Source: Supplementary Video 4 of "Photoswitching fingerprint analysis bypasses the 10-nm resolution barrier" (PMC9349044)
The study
The authors test how the spacing between fluorophores affects single-molecule localization microscopy. They build flat rectangular DNA origami carrying one labelling site (reference) or four sites set 18, 9, 6 or 3 nm apart, and image them by dSTORM (attached Cy5 dyes) or by DNA-PAINT.

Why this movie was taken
It is the DNA-PAINT recording of the 6-nm origami, one of a set covering the reference and all four spacings. There are no cells. Origami are fixed to a coverslip by biotin-NeutrAvidin. Each is designed to carry four short docking strands; Cy3B-labelled imager strands (5 nM in solution) bind them transiently, and a bound imager appears as a bright spot. Single greyscale panel, TIRF illumination at 561 nm. Recorded at 100 ms per frame for 30 min (18,000 images); the file has 6,000 frames. No clock is printed. Scale bar 2 µm; the four sites lie far below the diffraction limit in these raw images.

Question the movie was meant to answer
How do the fluorescent spots behave over the recording when docking sites are 6 nm apart, and does that behaviour change with time?

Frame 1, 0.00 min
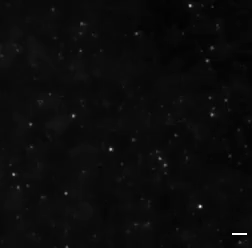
Short DNA strands are binding and leaving fixed origami here, and each bright spot most likely marks an origami holding a Cy3B imager at this moment. Each origami is a flat rectangle of folded DNA, held to the glass by biotin-NeutrAvidin and designed to present four docking strands 6 nm apart. Imagers diffuse in from solution, form a short duplex, glow in the evanescent field, then melt off. Free imagers move too fast to form spots and add only haze, so blinking comes from hybridization rather than dye photophysics, and fresh imagers replace bleached ones.

The experiment asks whether close spacing alters this cycle. At 6 nm, dyes bound together could exchange energy, and neighbouring strands could hinder one another. But with typical DNA-PAINT on-rates, about 10⁶ per molar per second, 5 nM imager would visit each site only every few minutes, so two neighbours should rarely be occupied at once.

The surface is now sparsely occupied: a few dozen separate spots lie on a dark background, probably with many unoccupied origami between them. Their unequal brightness could reflect imagers bound for only part of the exposure, uneven illumination or occasional double occupancy. One frame cannot separate these, nor show the four sites within a spot.

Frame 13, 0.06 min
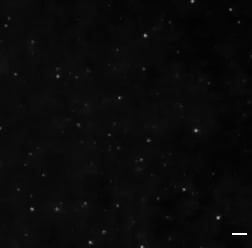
Imagers have turned over almost completely. Nearly all the strands bound at the start have left or gone dark, including those on the brightest spots, and imagers now light up other places, presumably different origami. No single shift of the whole field lines up the old and new patterns, so drift does not explain it. Bleaching could end some spots but could not create new ones, so fresh binding from solution must be feeding the surface.

The number of occupied spots stays at a few dozen, as expected if arrivals and departures are near balance. With the on-rate assumed earlier and a bound time of about a second, an origami with four accessible sites would be lit only about 2% of the time, which supports a large unoccupied reserve. Turnover appears as one step between distinct images, so it gives no dwell time, and nothing yet singles out an effect of 6-nm spacing.

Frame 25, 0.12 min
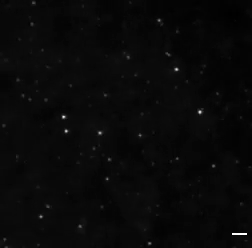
Imagers have again exchanged almost completely: none of the brighter spots from the previous image keeps its place, and a few dozen newly bound strands mark other positions. Turnover without a fall in spot number supports continued supply from solution and argues against progressive loss of docking sites so far.

The switch comes as one step and the new pattern then holds, because each image is shown for about ten file frames rather than because strands stay bound. The file then carries about 600 distinct images, and if these sample the 30 min evenly they lie about 3 s apart. With a one-second bound time, only about 5% of strands would survive that gap, so almost complete renewal is expected.

One newly lit pair sits about 0.4 µm apart, some sixty times the designed site spacing, so it is probably two neighbouring origami lit together. Sites 6 nm apart would merge into one spot. The few brightest spots could be imagers bound throughout the exposure, and do not by themselves show double occupancy.

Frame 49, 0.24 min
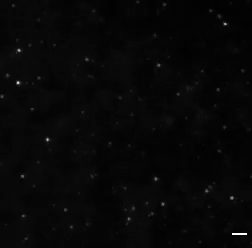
Imager exchange continues without any sign of depletion: over this interval the occupied set was replaced about three times, and none of the brighter spots from the previous image is lit at the same place now. So few images cannot say how often one origami is revisited, and a lack of returns does not mean that its docking strands are damaged.

The diffuse haze behind the spots has meanwhile faded to little more than half its level in the first image, while about fifty origami stay lit. The haze therefore does not simply follow the bound imagers. Bleaching of dye stuck to the glass or lying out of focus is a likelier cause than loss of imager from solution, which should have thinned the spots too.

Occupancy was not perfectly even. Bound imagers became somewhat scarcer midway and then recovered to about sixty spots. Independent binding and melting would make a count near 50 vary by about seven from image to image, so this dip and rebound is probably chance.

The bright spots remain a minority. Partial-exposure binding could explain some of the faint ones, and no effect of 6-nm spacing can be singled out.

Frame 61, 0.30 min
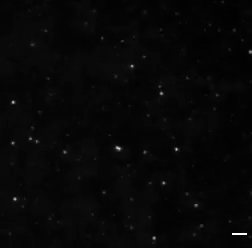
Imagers have exchanged almost completely again, while about sixty origami remain occupied, so binding from solution still balances melting and bleaching. None of the brighter spots keeps its place. One faint spot stays lit at essentially the same position as at 0.24 min, having been lit in the image before that too. Three images in a row suggest one imager that stayed bound, or stuck nonspecifically to the surface, more than separate visits to one origami. If each origami were lit 2% of the time, roughly one genuine return per image would be expected. Instead, spots in the images so far coincide with earlier positions no more often than unrelated positions would, so each origami is probably lit more rarely than that.

The brightest signal is now an elongated spot with two touching lobes about 0.35 to 0.4 µm apart. That exceeds the roughly 0.1 µm length of a typical rectangular origami, so the imagers probably sit on two neighbouring or clustered origami. It is not two 6-nm sites being resolved, and its brightness is not evidence of energy exchange or cooperative binding. No change in binding behaviour over time is apparent yet.

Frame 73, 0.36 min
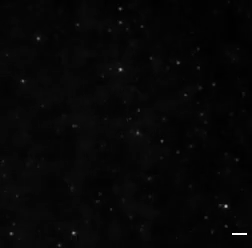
Both imagers in the bright two-lobed spot have melted off or gone dark, leaving nothing comparable there. That fits transient binding to neighbouring or clustered origami, and argues against a permanently fluorescent aggregate. Two independent imagers with bound times near a second would both be expected to leave within the estimated gap between distinct images, so their joint loss need not mean cooperative release.

Elsewhere the exchange is again almost complete: none of the brighter spots persists, and several dozen newly bound imagers light other positions. One faint spot lies within about 0.2 µm of a faint spot in the previous image, so it could be a return to the same origami or binding to a neighbour.

Fewer spots are very bright now, although total occupancy is similar. Counts this small fluctuate by chance, and partial-exposure binding also varies, so this is not evidence of quenching or lost docking strands at 6 nm.

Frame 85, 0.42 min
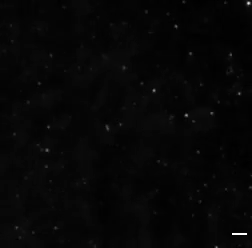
The imagers have exchanged once more, again in a single step between distinct images. None of the brighter spots keeps its place, yet several dozen origami remain occupied, so binding still keeps pace with melting and bleaching.

A new elongated spot with two lobes roughly 0.4 µm apart has appeared left of centre, away from the earlier two-lobed one. If about 60 imagers bind at random over this roughly 33-µm-wide field, about one pair should lie within 0.5 µm in any image. Such pairs therefore need no special clustering or cooperative binding, and the separation again points to two origami rather than two 6-nm sites.

One faint spot near the lower left edge returns at essentially its previous position. It could be a second imager on the same origami, or one imager that stayed bound, which the uncertain timing leaves open. Few spots are very bright, as before, and nothing yet shows a trend or an effect of 6-nm spacing.

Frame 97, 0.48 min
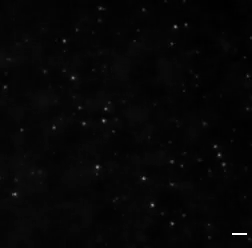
Imagers keep cycling on and off the origami, and one position has held imagers unusually long. A moderately bright spot in the upper part of the field, right of centre, occupies essentially the same position as at 0.42 min; in the image between it was only dimly lit. Two unrelated bright spots would seldom match within about 0.1 µm, so this is probably one origami. Either one imager stayed bound and flickered, or a second imager soon bound the same or another of its sites; the dim stage between favours neither.

Such cases are exceptions. Among all the images so far, spots coincide with earlier positions about as often as unrelated positions would, whereas origami lit 2% of the time, as assumed earlier, would have given several times more. Each origami is therefore probably lit far less than 2% of the time, or many visits are brief nonspecific contacts with the surface.

Elsewhere turnover is nearly complete. The two-lobed spot is gone, and a very bright spot near the centre came and went within the interval, so it was not a permanently fluorescent aggregate. Moderately bright spots are more numerous again, which supports reading the earlier scarcity as chance. Nothing yet points to a trend or a 6-nm effect.

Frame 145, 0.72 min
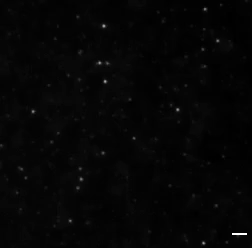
Imagers have kept cycling on and off the origami through at least four nearly complete exchanges, and none of the brighter spots from 0.48 min is lit at the same place now.

Occupancy was uneven on the way. Bound imagers thinned midway, leaving only a handful in the upper-left part of the field, but that area had refilled by the next distinct image. Docking strands destroyed there could not recover like that, so this is probably chance variation in independent binding.

Many of the current spots are faint, which could reflect partial-exposure binding or brief nonspecific sticking and does not require quenching between neighbouring dyes. At the rates assumed earlier only about one lit origami in 60 would carry a second imager, and because returns to any one place are rarer than those rates predict, the true fraction is probably lower still. Any 6-nm interaction between bound dyes would therefore be rare, and no trend is visible in this short interval.

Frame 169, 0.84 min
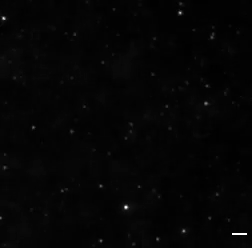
Imagers were replaced almost completely three times over this interval, and none of the brighter spots from 0.72 min is lit at the same place now. Several dozen origami are occupied again. Bright binding events became scarce partway through and then returned, within what independent binding allows.

One origami near the lower centre now shines far above most others, although nothing comparable was lit there earlier in the interval. It may hold one imager bound for the whole exposure under favourable illumination, or two at once, and a small cluster of origami would look the same. Two together should be uncommon: if each origami were lit even 2% of the time, over a hundred returns to earlier positions should have accumulated by now, but coincidences stand at the number expected from unrelated positions. A stepwise drop in brightness as imagers leave would help separate one from several, and these sparse images cannot show it. Energy exchange between two identical Cy3B dyes need not dim them, so brightness alone is a weak test of a 6-nm interaction.

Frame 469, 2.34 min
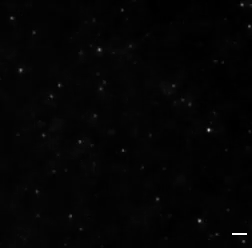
The imagers on the exceptionally bright origami near the lower centre have melted off or gone dark, and they were already gone by the next sampled time, about 15 s later by the labels. This argues against a permanently fluorescent cluster, but the drop was not caught, so one imager and two remain equally possible. No comparable signal returns there. Returns to any one place have been rare everywhere, so the silence is not evidence of site damage.

Elsewhere the brighter imagers were replaced at every sampled step. Bright binding was concentrated in the upper half late in the interval, then reappeared in the lower half, as independent binding could produce by chance. Averaged over all images in this stretch, about 44 origami are lit at a time, against about 51 in the first minute. That is a small but real fall, with bright spots hardly affected so far. The haze also kept fading, to about a third of its starting level. Imager supply and accessible docking strands still sustain exchange, and no effect of 6-nm spacing is separable.

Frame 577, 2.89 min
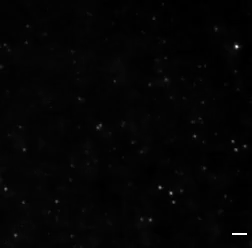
Imagers are still cycling on and off the origami at a steady pace. The brighter bound strands were replaced at each of the six sampled steps, and none of those from 2.34 min is lit at the same place now. Several dozen origami are occupied, many only faintly, so arrivals still match melting and bleaching.

Bright binding was scarce in the lower half around 2.71 min, then returned there, now including a loose group of bright spots lower right of centre. These lie a micrometre or more apart, so they are separate origami, and chance grouping explains them.

A close pair left of centre, about 0.5 µm apart, again fits two origami. Another such pair, nearer the right edge, came and went earlier in the interval, in line with the roughly one chance pair per image estimated before. One very bright origami at the upper right is newly lit, and its imager number remains unknown. Nothing indicates site loss or a 6-nm effect.

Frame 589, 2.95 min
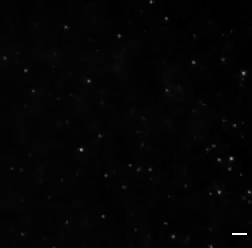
Imagers have exchanged almost completely again. The very bright origami at the upper right, newly lit at 2.89 min, has already gone dark. Its signal was therefore brief, which fits transient binding and argues against a permanently fluorescent cluster. One imager melting off or bleaching, or several leaving between images, would look the same here, so its brightness still does not count the imagers. The brightest spot now nearby lies nearly 4 µm away and must be a different origami.

The loose bright group lower right of centre has also emptied, while imagers light several separate origami nearer the right edge. One faint spot right of centre lies about 0.3 µm from a faint predecessor, but with some 60 spots per image about one match that close is expected by chance, so it is weak evidence for rebinding.

Several dozen origami remain occupied, so binding still keeps pace with loss, with no trend or 6-nm effect visible.

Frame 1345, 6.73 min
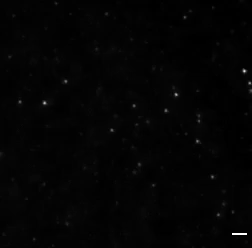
Imagers kept binding and leaving through a much longer stretch: none of the brighter spots persisted across any of the six sampled steps. Between consecutive images, about 3 s apart if they are evenly spaced, only about one clear spot in 200 was still lit at its place. That puts the typical bound, fluorescent time below a second, by melting or bleaching. Rare exceptions exist, including one faint spot that kept its place through five images in a row near 5.5 min.

On average about 42 origami were lit at a time, roughly a fifth fewer than in the first minute. Bright binding was sparse at 3.58 and 6.10 min and recovered each time, as chance would give, but the slow average fall does not reverse. Cy3B imagers are known to destroy docking strands through reactive oxygen (PMC6321339), which could explain it; nothing here reports the cause.

A very bright origami in the upper half at 4.84 min was dark by 5.47 min, which again fits transient occupancy. The bright spot near the right edge lies about 0.35 µm from one at 2.95 min, so it is probably a neighbouring origami, although slight stage drift could disguise rebinding. No 6-nm effect is separable.

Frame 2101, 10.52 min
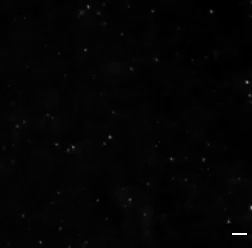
Imagers went on exchanging over the fixed origami, with the brighter bound strands replaced at every sampled step, but fewer origami are lit at any moment: about 39 on average through this stretch, a quarter below the first minute. Clear spots have thinned too, if somewhat less, and a typical spot is no dimmer than at the start. Fewer imagers are therefore bound, rather than the same number shining more weakly.

Bright binding moved around the field. The centre held only faint spots at 8.00 min, carried several bright ones at 9.26 min, and is mostly faint again, while a loose group at the lower left at 9.89 min has dispersed. Lasting loss confined to one area would keep that area empty, so independent binding is the likelier cause of the local changes, while any site loss must be spread across the field.

A two-lobed signal right of centre at 9.26 min, its lobes about 0.5 µm apart, was gone by 9.89 min, again fitting imagers on two neighbouring origami.

No very bright imager is bound in the current image, although several were at 9.26 and 9.89 min. That is ordinary variation between images, separate from the slow fall, and needs no 6-nm interaction.

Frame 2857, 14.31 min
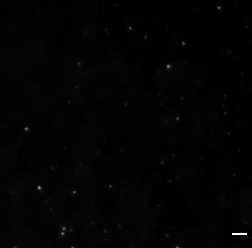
Imagers are still exchanging over the origami, with none of the brighter spots persisting between samples, while occupancy keeps slipping. About 35 origami were lit at a time through this stretch, roughly a third below the first minute, and bright bound imagers have begun to thin as well. One very bright origami was lit in the upper half at 11.15 min, binding looked weak at 12.41 and 13.05 min, and about fifteen bright imagers were bound at 13.68 min. Swings of that size are what independent binding gives around a slowly falling mean, so the recovery at 13.68 min does not rule out gradual loss of docking strands.

Two bright spots about 0.7 µm apart at the lower left are separate origami.

Partial exposures explain only a minority of the faint spots: with bound times of 0.6 to 1 s and 100 ms exposures, about a fifth to a quarter of visible imagers should be cut short. Shorter binding, brief nonspecific sticking to the surface, or uneven excitation or focus could account for the rest. None requires a 6-nm interaction.

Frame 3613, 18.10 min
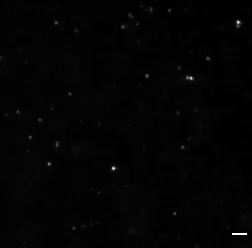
Imager binding fell to its lowest point so far and recovered, on top of a continuing slow decline. None of the brighter spots lasted from one sample to the next. At 17.46 min only about half a dozen origami were clearly lit, with the upper right nearly dark. By 18.10 min about thirty were lit again, some very bright. The dip was about half the usual count for this stretch, a deep but possible chance low among several hundred images; permanent site loss would not reverse. The average has nevertheless reached about 32 lit origami, nearly 40% below the first minute, and that has not reversed.

Two bright pairs are now lit toward the upper right, each with lobes about 0.5 µm apart, and a fainter elongated spot lies at the left. Each bright pair fits two neighbouring origami. Three such signals exceed the one or so expected by chance, so slight origami clustering is possible, though one image is weak evidence.

A spot near the top matches one lit at 16.20 min but not between, perhaps rebinding to the same origami. Chance matches are likely among so many comparisons. No 6-nm effect is separable.

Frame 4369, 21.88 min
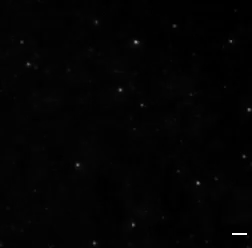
Imager exchange continues: the brighter bound strands were replaced at every sampled step, and none from 18.10 min is lit at the same place now. Both bright two-lobed signals were gone by the next sample, which fits transient binding to neighbouring origami. No comparable bright pair is lit now, so the excess noted at 18.10 min was probably chance, although dark clusters of origami would be invisible here.

Bright binding was scarce at 19.99 min, recovered to about a dozen origami at 21.25 min, and remains nearly as strong. The lower left has thinned to one clear spot, after holding several at 20.62 min. Such quick reversals argue against abrupt destruction of whole areas.

Gradual loss is another matter. Averaged over this stretch, about 28 origami are lit at a time against about 51 in the first minute, and bright ones have fallen by about a third. If imager supply is steady, roughly two in every five accessible docking strands have stopped working, or origami have been lost. A falling imager concentration would look the same. The fall is smooth and field-wide, and no 6-nm effect can be singled out.

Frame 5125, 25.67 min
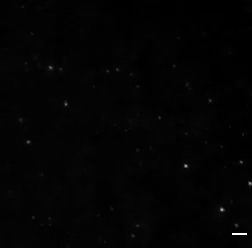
Imagers are still binding and leaving late in the recording, with the brighter bound strands replaced at every sampled step. Bright binding weakened at 23.15 min, returned by 24.41 min, and fell at 25.04 min to about two clearly bright origami. It has since returned to what is now its usual level: the brightest imagers lie toward the lower right while the top holds only faint ones. That area held several bright imagers at 21.88 min, so chance is likelier than local strand loss.

The usual level itself has dropped. About 25 origami are lit at a time through this stretch, half the number in the first minute, while a typical spot is as bright as before. Weaker excitation or lost focus should have dimmed the spots, so fewer binding events are the simplest reading. Photodamage to docking strands could cause that, but how much bound dye each strand has seen is unknown, because returns to any one place are too rare to count visits.

A bright spot with a fainter companion about 0.5 µm away appeared at the right at 23.78 min and was gone by 24.41 min, again fitting neighbouring origami. No 6-nm effect is separable.

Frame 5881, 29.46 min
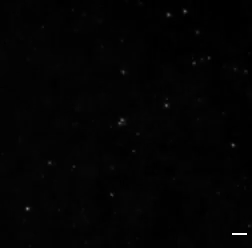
Imagers are still binding and leaving near the end of the recording: the brighter bound strands were replaced at every sampled step, and about a dozen origami are lit clearly. The top, which held only faint spots at 25.67 min, carries bright imagers again, which weakens local strand loss as its cause. The lower right has instead emptied, after holding a bright group at 27.57 min.

A newly lit cluster near the centre has two clear lobes about 0.5 µm apart and perhaps a fainter third, so it probably marks neighbouring origami.

Exchange has slowed across the field. On average about 22 origami were lit at a time in this stretch, well under half the number in the first minute, and bright bound imagers have halved too. Imagers still turn over from one image to the next, so the fall probably comes from fewer arrivals rather than shorter stays. Since imagers rarely occupy two 6-nm sites together, energy exchange between bound dyes is an unlikely cause; damaged docking strands, lost origami or less imager would each fit. Separating them needs single-origami time traces and comparison with the one-site reference.

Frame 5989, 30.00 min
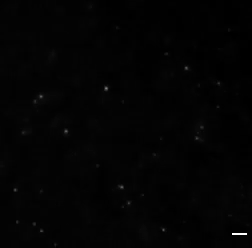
Imagers are still binding and melting off as the recording ends. The two-lobed cluster near the centre had gone dark by the next sample, which fits brief binding to neighbouring origami. Only about two bright imagers were bound at 29.64 min and about eight by 29.73 min; with four or five now usual, both are ordinary chance.

Most of the brighter spots are replaced between samples, with one exception. A moderately bright spot near the top stayed lit at the same place through six images in a row, from about 29.70 to 29.95 min, and is dark in the last. At roughly 15 s by the labels it far outlasts a typical stay. An imager held unusually firmly, perhaps stuck nonspecifically, is likelier than repeated visits, because its brightness hardly changed. At 29.82 min a spot lit about 0.5 µm from one that had just gone dark, so it is more likely a neighbouring origami than rebinding.

About 20 origami are lit on average now, around a dozen clearly, including left and right groups whose members lie about a micrometre or more apart. Blinking has stayed sparse and renewable throughout, but the number of bound imagers has more than halved, bright and faint alike. Low simultaneous occupancy probably keeps dyes on 6-nm sites from interacting, though this movie alone cannot prove it.

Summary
Rectangular DNA origami sit fixed on glass, each designed to present four docking strands 6 nm apart. Cy3B imagers bind from solution, glow briefly, then melt off or bleach. At 0.00 min about 60 spots marked occupied origami, about a dozen of them bright. By 0.06 min almost all had been replaced, and so it went on to 30.00 min: after about 3 s, if the distinct images are evenly spaced, fewer than one spot in 100 is still lit beyond chance. That puts the typical bound, fluorescent time near 0.6 s, and needs a steady fresh supply. A few imagers stayed far longer, the longest through six images at about 29.70 to 29.95 min.

The main change over time is a smooth loss of occupancy. Lit origami averaged about 48 in the first three minutes and 23 in the last three. Bright and faint spots fell alike, and typical spot brightness did not change. The dips at 17.46 and 29.64 min are ordinary chance scatter around this trend. Diffuse haze also faded, mostly within the first minute, well ahead of the spots.

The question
Mostly answered at the level of visible spots. With sites 6 nm apart, spots stay sparse, separate and transient throughout, with no switch to another blinking behaviour, but binding halves over the recording. The decline is not specific to 6 nm: between the first and last three minutes the one-site reference loses 36%, the 18-nm origami 41%, 9-nm 44%, 6-nm 52% and 3-nm 45%. With one recording of each, these differences cannot be assigned to spacing.

Rare double occupancy would explain why close spacing need not disturb blinking. Returns to the same place are scarcely above chance, far below the 2% first assumed, so two 6-nm sites should seldom be lit together. Four-site resolution and dwell times on single origami still need continuous traces and localizations.

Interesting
1. Binding halved while each spot kept its brightness, so defocus or weaker excitation is unlikely. Reactive oxygen from Cy3B imagers destroys docking strands in other DNA-PAINT work, only where the sample is illuminated, and oxygen scavengers largely prevent it (PMC6321339). Lost origami or falling imager concentration could also contribute. Confidence in the decline is high, in its cause low to moderate. Move to an unexposed area at the end, and repeat with scavengers.

2. One origami is almost never seen twice. Either origami are very dense, tens of thousands in the field and each lit about 0.1% of the time or less, or many spots are nonspecific sticking. Confidence in the rarity is good, in the reason low. An origami without docking strands would give the nonspecific rate.

3. Fewer imagers remain after one image step here (about 0.6% beyond chance) than in the reference (1.9%) or the 18-nm recording (1.4%); 9 nm and 3 nm give 0.8%. Close sites might shorten the fluorescent stay, but excitation, drift or bleaching could differ between single recordings. Confidence is low. Dwell-time histograms from repeated full-rate recordings would test it.

4. Pairs 0.4 to 0.5 µm apart recurred, three candidates at 18.10 min, but over the whole movie they are no more common than randomly placed spots would give, so clustering of origami is not supported.

